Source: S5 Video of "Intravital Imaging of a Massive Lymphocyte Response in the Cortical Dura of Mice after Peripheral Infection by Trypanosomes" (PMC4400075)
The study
The authors infect mice with Trypanosoma brucei brucei, the sleeping sickness parasite, by intraperitoneal injection. They then use a two-photon microscope to film parasites and immune cells in living, anaesthetised mice through the thinned skull over the parietal cortex, leaving the meninges intact.

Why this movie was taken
Parasites sometimes lose their fluorescent protein, so the DNA-binding drug furamidine was injected intravenously as another label. Host cell nuclei are blue; trypanosome nuclei and kinetoplasts (a second DNA-containing body in each parasite) can be blue or, as here, red (above 555 nm). The site is the dura, the outer layer of the meninges. Excitation 780 nm. A blood plasma marker was routinely injected with furamidine, but the caption does not say which was used here or identify the broad red band. Mouse strain and day of infection are not given for this movie. One panel; 99 frames, about 0.12 s apart, about 12 s by the printed clock. Scale bar 18 µm.

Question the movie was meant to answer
What can be seen of furamidine-labelled trypanosomes and host cells in living tissue, and how does each behave over these seconds?

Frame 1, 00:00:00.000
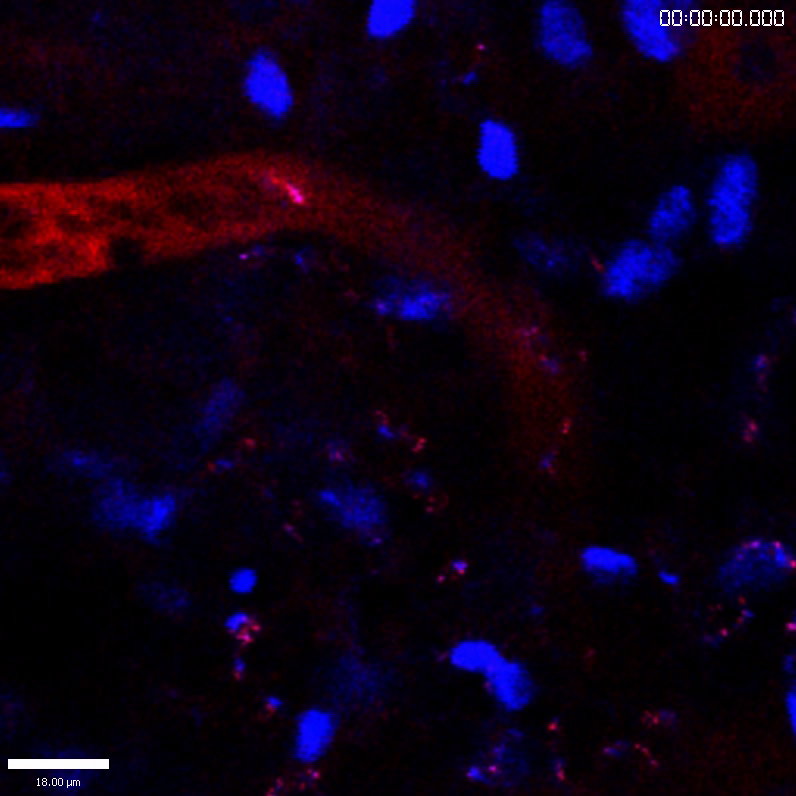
The dura is a collagen-rich, vascularised membrane housing fibroblasts and immune cells. Its vessels are known to be leakier than those behind the blood-brain barrier, giving blood-borne trypanosomes a possible way into the tissue. Each parasite swims with a flagellum whose base is linked to the kinetoplast, its mitochondrial DNA. Furamidine binds the minor groove of AT-rich DNA, so it marks host nuclei as well as parasite nuclei and kinetoplasts. The movie tests whether motion on a scale of seconds separates live parasites from resident cells.

Host nuclei, many of them ovals about 7 by 12 µm, are scattered through the tissue; stromal cells and leukocytes probably both contribute, but shape alone cannot assign them. A curving band, about 18 µm wide where brightest, is probably a vessel filled with plasma marker. Its dark gaps would then be blood cells excluding the dye, and its fading along the bend may reflect the vessel leaving the focal plane. Long-wavelength puncta lie in the tissue, some paired or clustered, and a brighter streak overlies the band. The puncta are small enough for parasite nuclei and kinetoplasts, but those crowding around host nuclei could be dye in host vesicles or ingested debris. One frame shows neither flow nor swimming.

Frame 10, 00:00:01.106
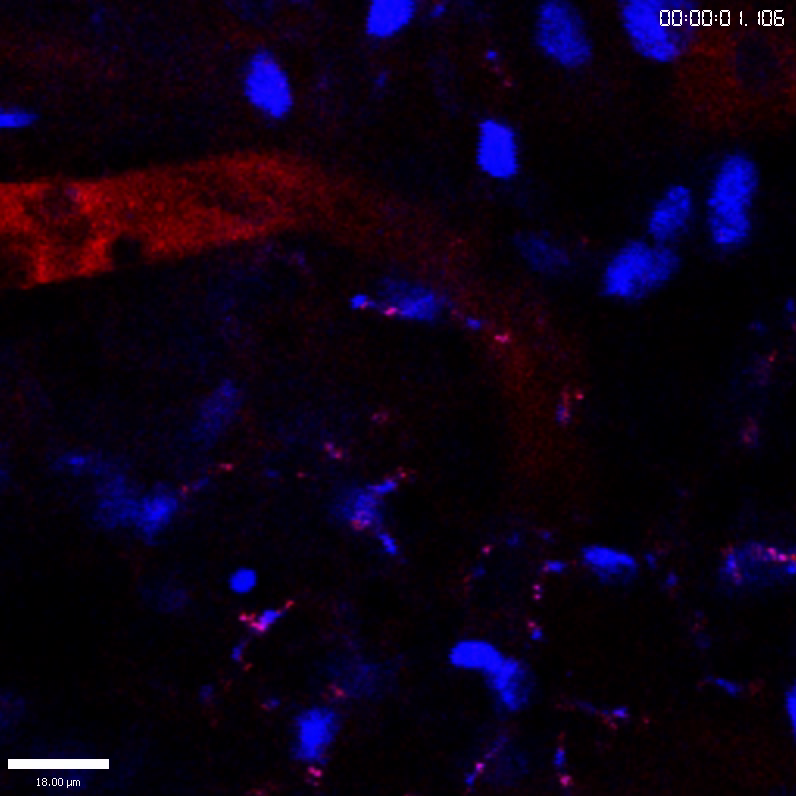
Parasites in the dura are moving vigorously while the host tissue holds still. Over 1.1 s the large host nuclei keep their positions, so tissue drift cannot explain how the small puncta rearrange between successive frames. Flagellar beating probably drives this, although depth changes prevent every punctum from being tracked. Some parasites travel: a short-wavelength body flanked by two long-wavelength puncta glides about 6 µm along its own axis toward the irregular host nucleus by 0.86 s, keeping its order. Others writhe without travelling far, including a group near the small round nucleus, as if confined by matrix or cells. Clusters with more spots may be overlapping parasites or, as reported for related dyes in trypanosomes (PMC3957857), uptake into acidic organelles. The host-vesicle reading weakens for the mobile puncta, but not for those persisting along the rim of one large nucleus.

In the vessel, most dark gaps rearrange, consistent with blood movement. From 0.6 s, however, a round gap about 6 µm across creeps toward the bend at roughly 12 µm/s with labelled bodies on its leading edge. This is probably a leukocyte slowed by the wall and carrying or pushing a trypanosome, though labelled material inside the cell could look the same. Another gap, at the inner wall, stays put, perhaps an adherent cell.

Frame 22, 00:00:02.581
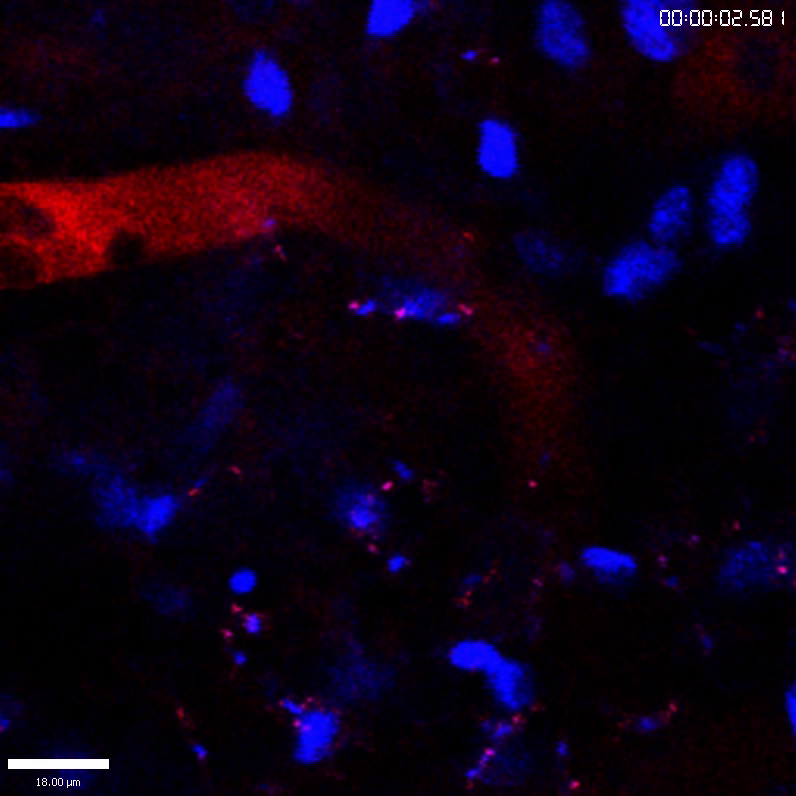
A trypanosome runs through the dura and comes back the way it came. Beside the central host nucleus, a short-wavelength body leads and a long-wavelength punctum follows about 10 µm in 0.74 s, roughly 14 µm/s. From about 2.0 s both move back some 6 µm with the punctum now in front, so the parasite probably reversed rather than turned round. Others mostly turn in place: above the vessel, a short-wavelength body and its long-wavelength partner swing from a steep to a nearly level alignment about 5 µm apart. The three-body row beside the irregular host nucleus shifts only 1–3 µm, so that parasite has stopped and may be tethered there.

Most puncta lining the large nucleus near the vessel-free margin disperse by about 2.1 s, weakening my earlier host-vesicle reading for them.

In the vessel, the labelled bodies on the creeping cell spread into a row about 8 µm long at 1.23 s, as expected of one attached trypanosome uncurling. The cell then moves about 10 µm toward the bend in 0.12 s, as if flow had freed it, and is lost from view. The gap at the inner wall holds through this, which strengthens the case for an adherent cell.

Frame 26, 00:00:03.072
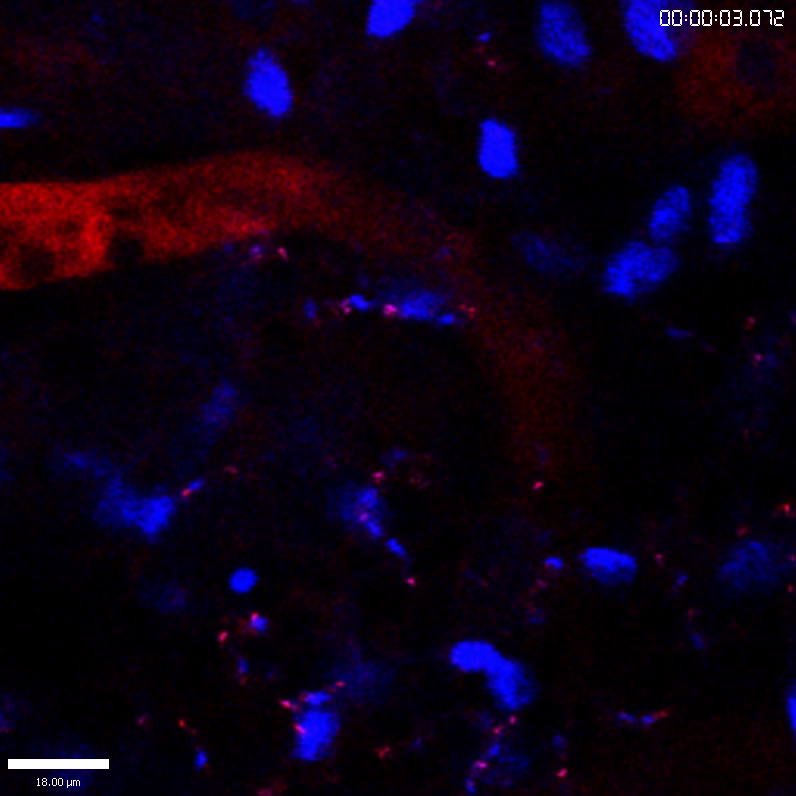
Parasites that seem held in place are still beating, so tethering rather than inactivity explains their lack of travel. At the vessel's inner edge, the long-wavelength punctum hardly moves while its short-wavelength partner, 4–6 µm away, swings off the dye column within 0.12 s and stays beside it. A live wall should block such a swing, so this trypanosome probably lies outside the lumen, overlapping it in projection, although one plane cannot prove it.

Beside the irregular host nucleus, the short-wavelength body of the three-body parasite tilts steeply over its neighbouring punctum, then back, as expected of a tethered cell. Above the vessel, the earlier pair returns from level to steep at about 4.5 µm, as expected of one cell rocking under a beating flagellum.

Near the central host nucleus, a punctum sweeps about 9 µm in 0.25 s and ends beyond its short-wavelength partner, as if the parasite that had run there doubled over, though a different parasite entering the plane could mimic this. Host nuclei and the gap at the vessel wall stay put.

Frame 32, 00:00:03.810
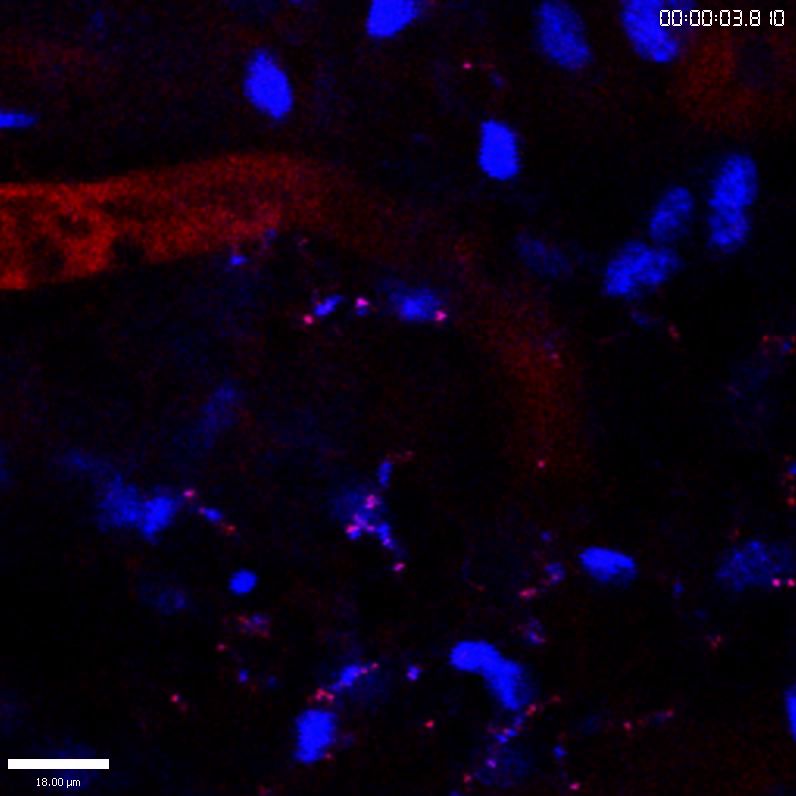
Trypanosomes are reorienting whole within the dura rather than cruising through it. The three-body parasite beside the irregular host nucleus pivots by about 110° in 0.74 s. The order of the three holds and the outer puncta stay 7–10 µm apart, as expected of one elongated parasite turned by its flagellum. The short-wavelength body stays closer to the same punctum, so the end that faced the host nucleus now points away from it. A nucleus and kinetoplast would explain two of the bodies; the third may be an acidic organelle, or part of a second parasite. One punctum ends almost where the other began, so a view of only the first and last moments would miss the turn.

At the vessel's inner edge, the short-wavelength body settles just outside the dye while the long-wavelength signal shifts and dims, so my fixed long-wavelength anchor no longer holds. Another punctum overlying the vessel's faint limb jitters by only a few micrometres; free plasma flow would probably carry it off, so it is likely outside or attached to the wall. Host nuclei and the round wall gap stay put.

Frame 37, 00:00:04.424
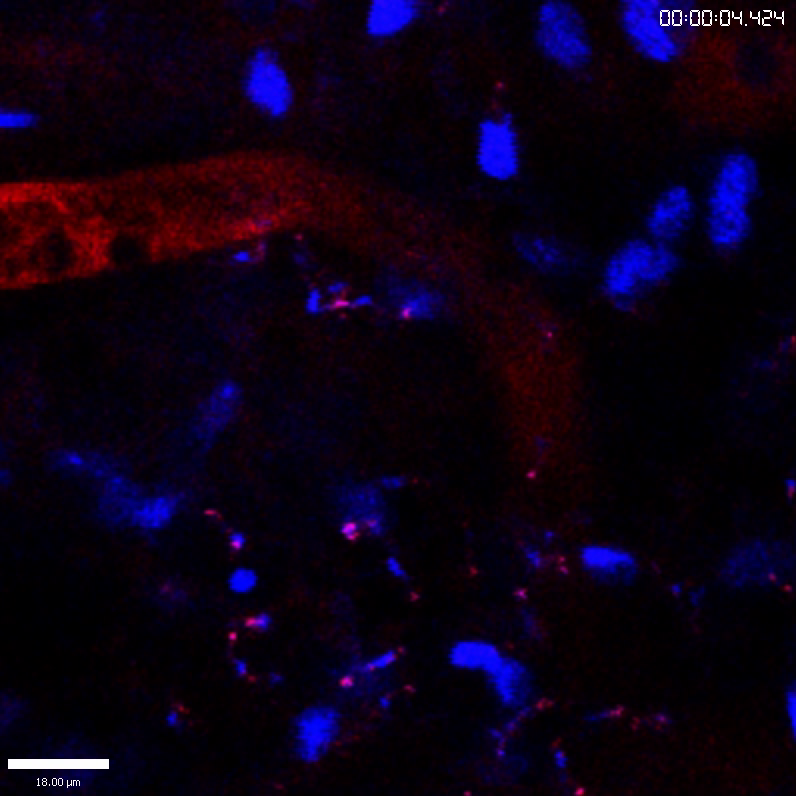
The three-body trypanosome now swims away from the irregular host nucleus after turning. It keeps its order and moves toward the small round nucleus, led by the end it had just swung round. Its trailing punctum advances about 5 µm in 0.61 s, roughly 9 µm/s, below the 21 µm/s maximum reported for trypanosomes in plain medium (PMC3499580). The leading punctum advances only 2–3 µm, so the outer puncta end closer together; the parasite is probably bending or tilting, perhaps against an obstacle near that nucleus.

Above the vessel, another punctum moves about 7 µm through successive frames toward an oval host nucleus, with its fainter partner apparently ahead. This looks like a whole parasite sliding over or under a stationary cell.

At the vessel's inner edge, the pair rocks upright and back while holding its place. Inside the bend, several short-wavelength bodies now surround long-wavelength signal, suggesting overlapping parasites. Some host nuclei change brightness without moving, so slight focal shifts may explain puncta that only appear or vanish. The round wall gap stays put.

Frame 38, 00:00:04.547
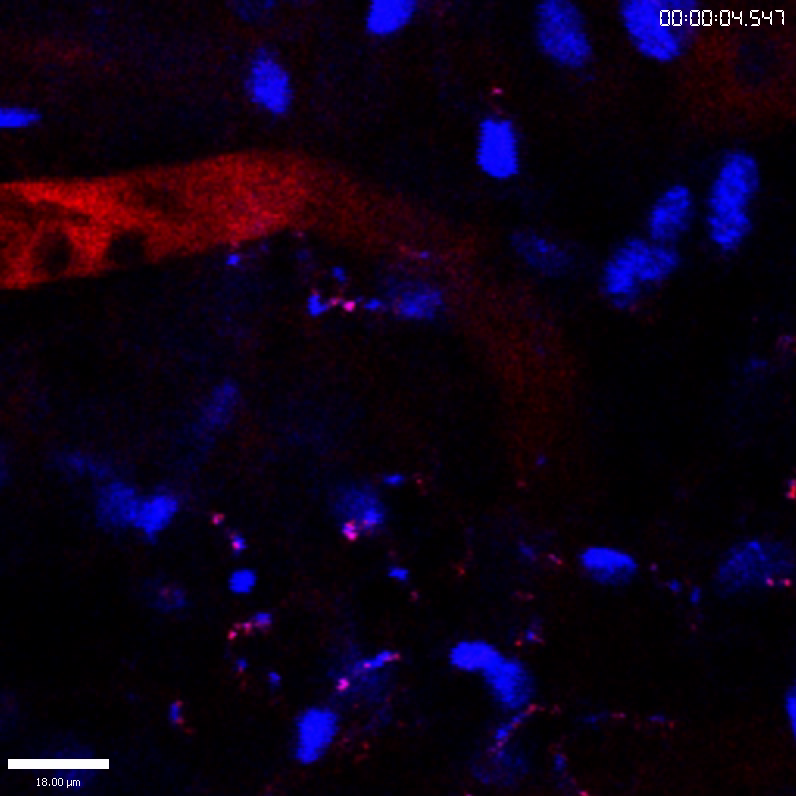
Blood cells are still passing through the vessel while at least two others linger against its wall. The plasma-marker pattern upstream of the bend fills in and rearranges within 0.12 s, yet a second round gap, nearer the movie's edge, hardly moves in that time. It is not fixed like the first, though: since about 3.3 s it has crept some 2.5 µm toward it, about 2 µm/s. Both are about 6–7 µm across, so one adherent and one slowly rolling leukocyte are possible. Neither contains a furamidine-bright nucleus, which could mean red cells held at the wall, a nucleus outside this plane or little dye uptake.

The three-body parasite continues to shorten in projection: its trailing punctum advances about 1.5 µm while the leading ones hardly move. This supports bending or tilting against something near the small round nucleus, rather than free swimming. Inside the vessel bend, two short-wavelength bodies shift about 2 µm in different directions while a third nearly holds, as expected of overlapping parasites beating independently. Some host nuclei fade slightly in place, so focal change probably contributes to disappearing puncta.

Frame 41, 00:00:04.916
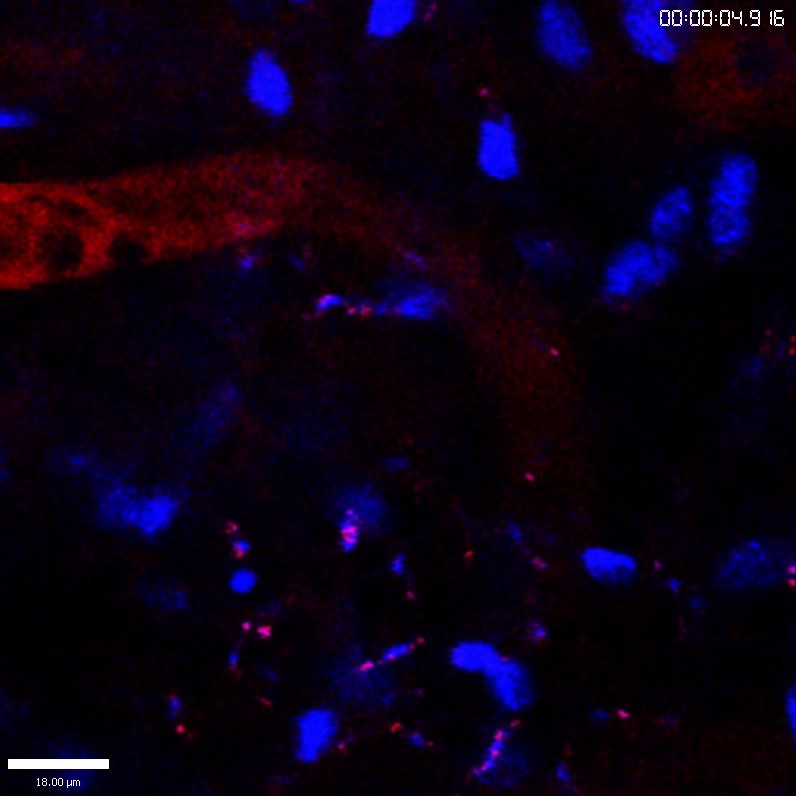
Trypanosomes probably ride in the blood while others swim in the dura. Near the movie's edge, adjacent short- and long-wavelength bodies about 4 µm apart appear over the plasma column in one frame and are gone 0.12 s later. That is probably a circulating parasite, although one crossing the focal plane outside the wall could look the same. The wall gap nearer the bend stays fixed while the cell pattern changes around it, but the second creeps another 1 µm toward it, about 3 µm/s, which suits a rolling cell.

Next to the lobed host nucleus, a parasite with its bodies in line glides along its own axis, keeping their order and covering roughly 5 µm in 0.37 s, about 14 µm/s. On that nucleus's other side, another chain shifts about 4 µm in nearly the opposite direction, so self-propulsion explains this better than tissue drift or fluid flow.

Beside the small round nucleus, the three-body parasite compresses further: its trailing punctum advances about 3 µm and its leading part only about 1 µm, consistent with continued bending or tilting.

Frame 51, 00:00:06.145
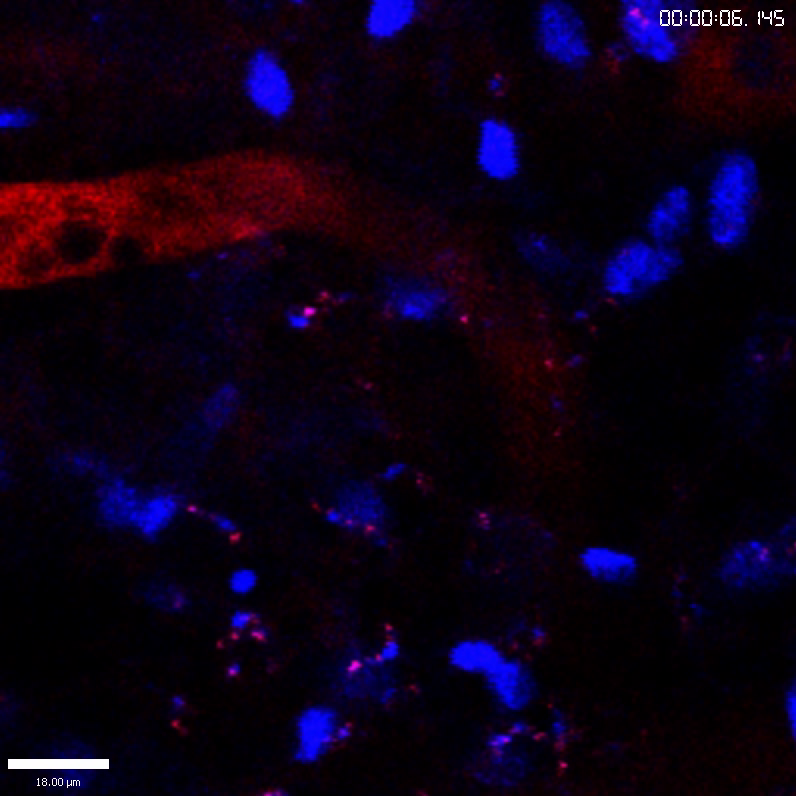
Confined parasites alternately fold and straighten, as expected if their flagella keep beating against obstacles. The three-body trypanosome beside the small round nucleus stays compressed until about 5.5 s, then stretches back to roughly 9 µm as its outer punctum swings about 8 µm toward the irregular host nucleus. This supports bending or tilting over lasting shortening. Its other two bodies follow by about 4 µm, so it is backing out as well as stretching; trypanosomes reverse their flagellar beat and swim backwards in narrow pillar arrays and collagen networks (PMC3499580), though the beat itself is not visible here.

Inside the vessel bend, another parasite does the opposite: its short-wavelength body slides about 6 µm and nearly stops, then its nearest punctum closes from about 7 to 2.5 µm. The parasite by the lobed nucleus kinks from straight to elbowed.

In the vessel, the wall gap nearer the bend stays put while its neighbour creeps about 4 µm along the wall at roughly 3 µm/s and the cells around it change. That suits a rolling leukocyte better than a firmly adherent cell, though its identity is unproven.

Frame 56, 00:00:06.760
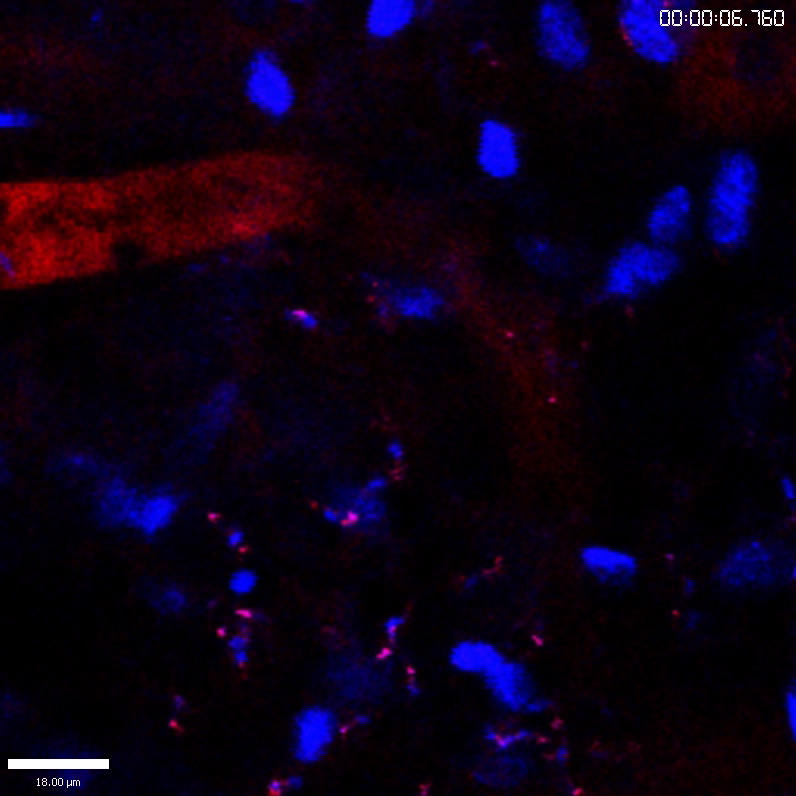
Blood flow is probably carrying off the creeping cell I took for a rolling leukocyte, while its neighbour holds to the vessel wall. The larger gap shifts only about 1 µm until 6.39 s, then leaves. By 6.51 s a similar round gap lies about 29 µm away toward the bend, and it advances another 10 µm in the next 0.12 s. Detachment fits, although a different cell could have arrived in that same step. Paired short- and long-wavelength bodies again flash over the plasma for a single frame, supporting circulating parasites.

In the dura, the three-body trypanosome glides steadily back toward the small round nucleus at about 6 µm/s, staying 8–9 µm long. Any backing out, which I suggested earlier, was therefore brief.

Inside the vessel bend, a parasite stretches from about 2 to 7 µm between its short-wavelength body and nearest bright punctum by 6.51 s, then refolds within 0.25 s while hardly travelling, as expected of a tethered or obstructed cell with a working flagellum.

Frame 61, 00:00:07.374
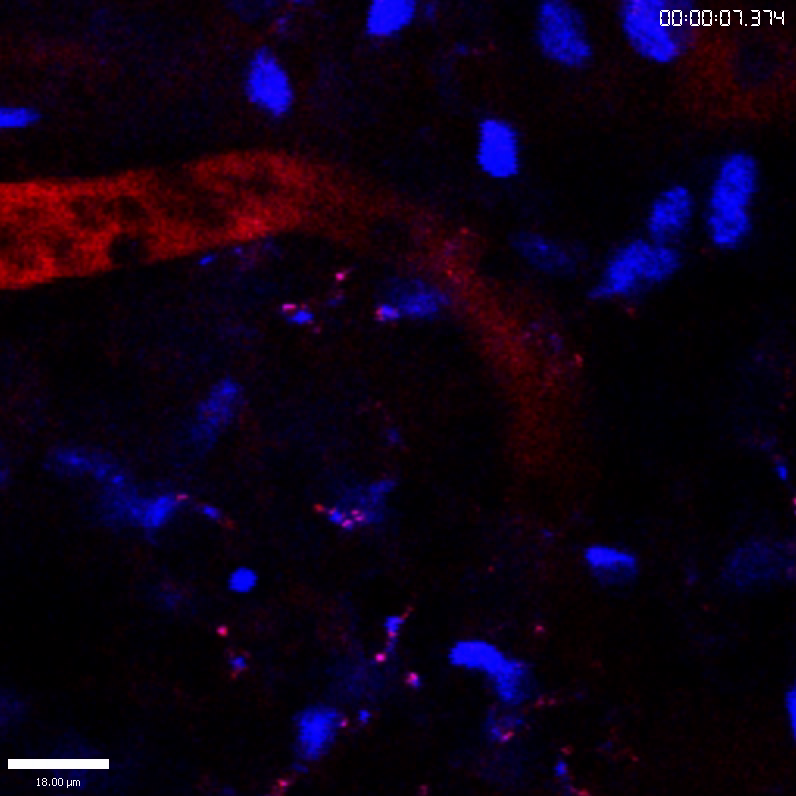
Trypanosomes can go back over their path without turning round. The three-body parasite reverses course and moves steadily away from the small round nucleus, its former rear leading, by about 6 µm in 0.61 s (roughly 10 µm/s) to the edge of the irregular host nucleus. Its bodies keep their order and it stays 8–10 µm long. This second withdrawal looks like shuttling along one track, probably by reversing the flagellar beat, as trypanosomes are known to do in confined spaces (PMC3499580).

Inside the vessel bend, the refolded parasite opens again from about 2 to 5.5 µm by 7.00 s, then closes to 3 µm. Its long-wavelength punctum now lies on the other side of the short-wavelength body, so the parasite probably flipped over while folded rather than simply reopening. The punctum stays almost fixed from 6.88 s, pointing to one tethered part.

Over the plasma, furamidine-labelled bodies flash again at 7.00 and 7.13 s. The second flash lies about 11 µm farther from the bend, against the apparent flow, so these are probably different circulating parasites. The round wall gap still holds. Several puncta below the small round nucleus vanish, probably by leaving the plane.

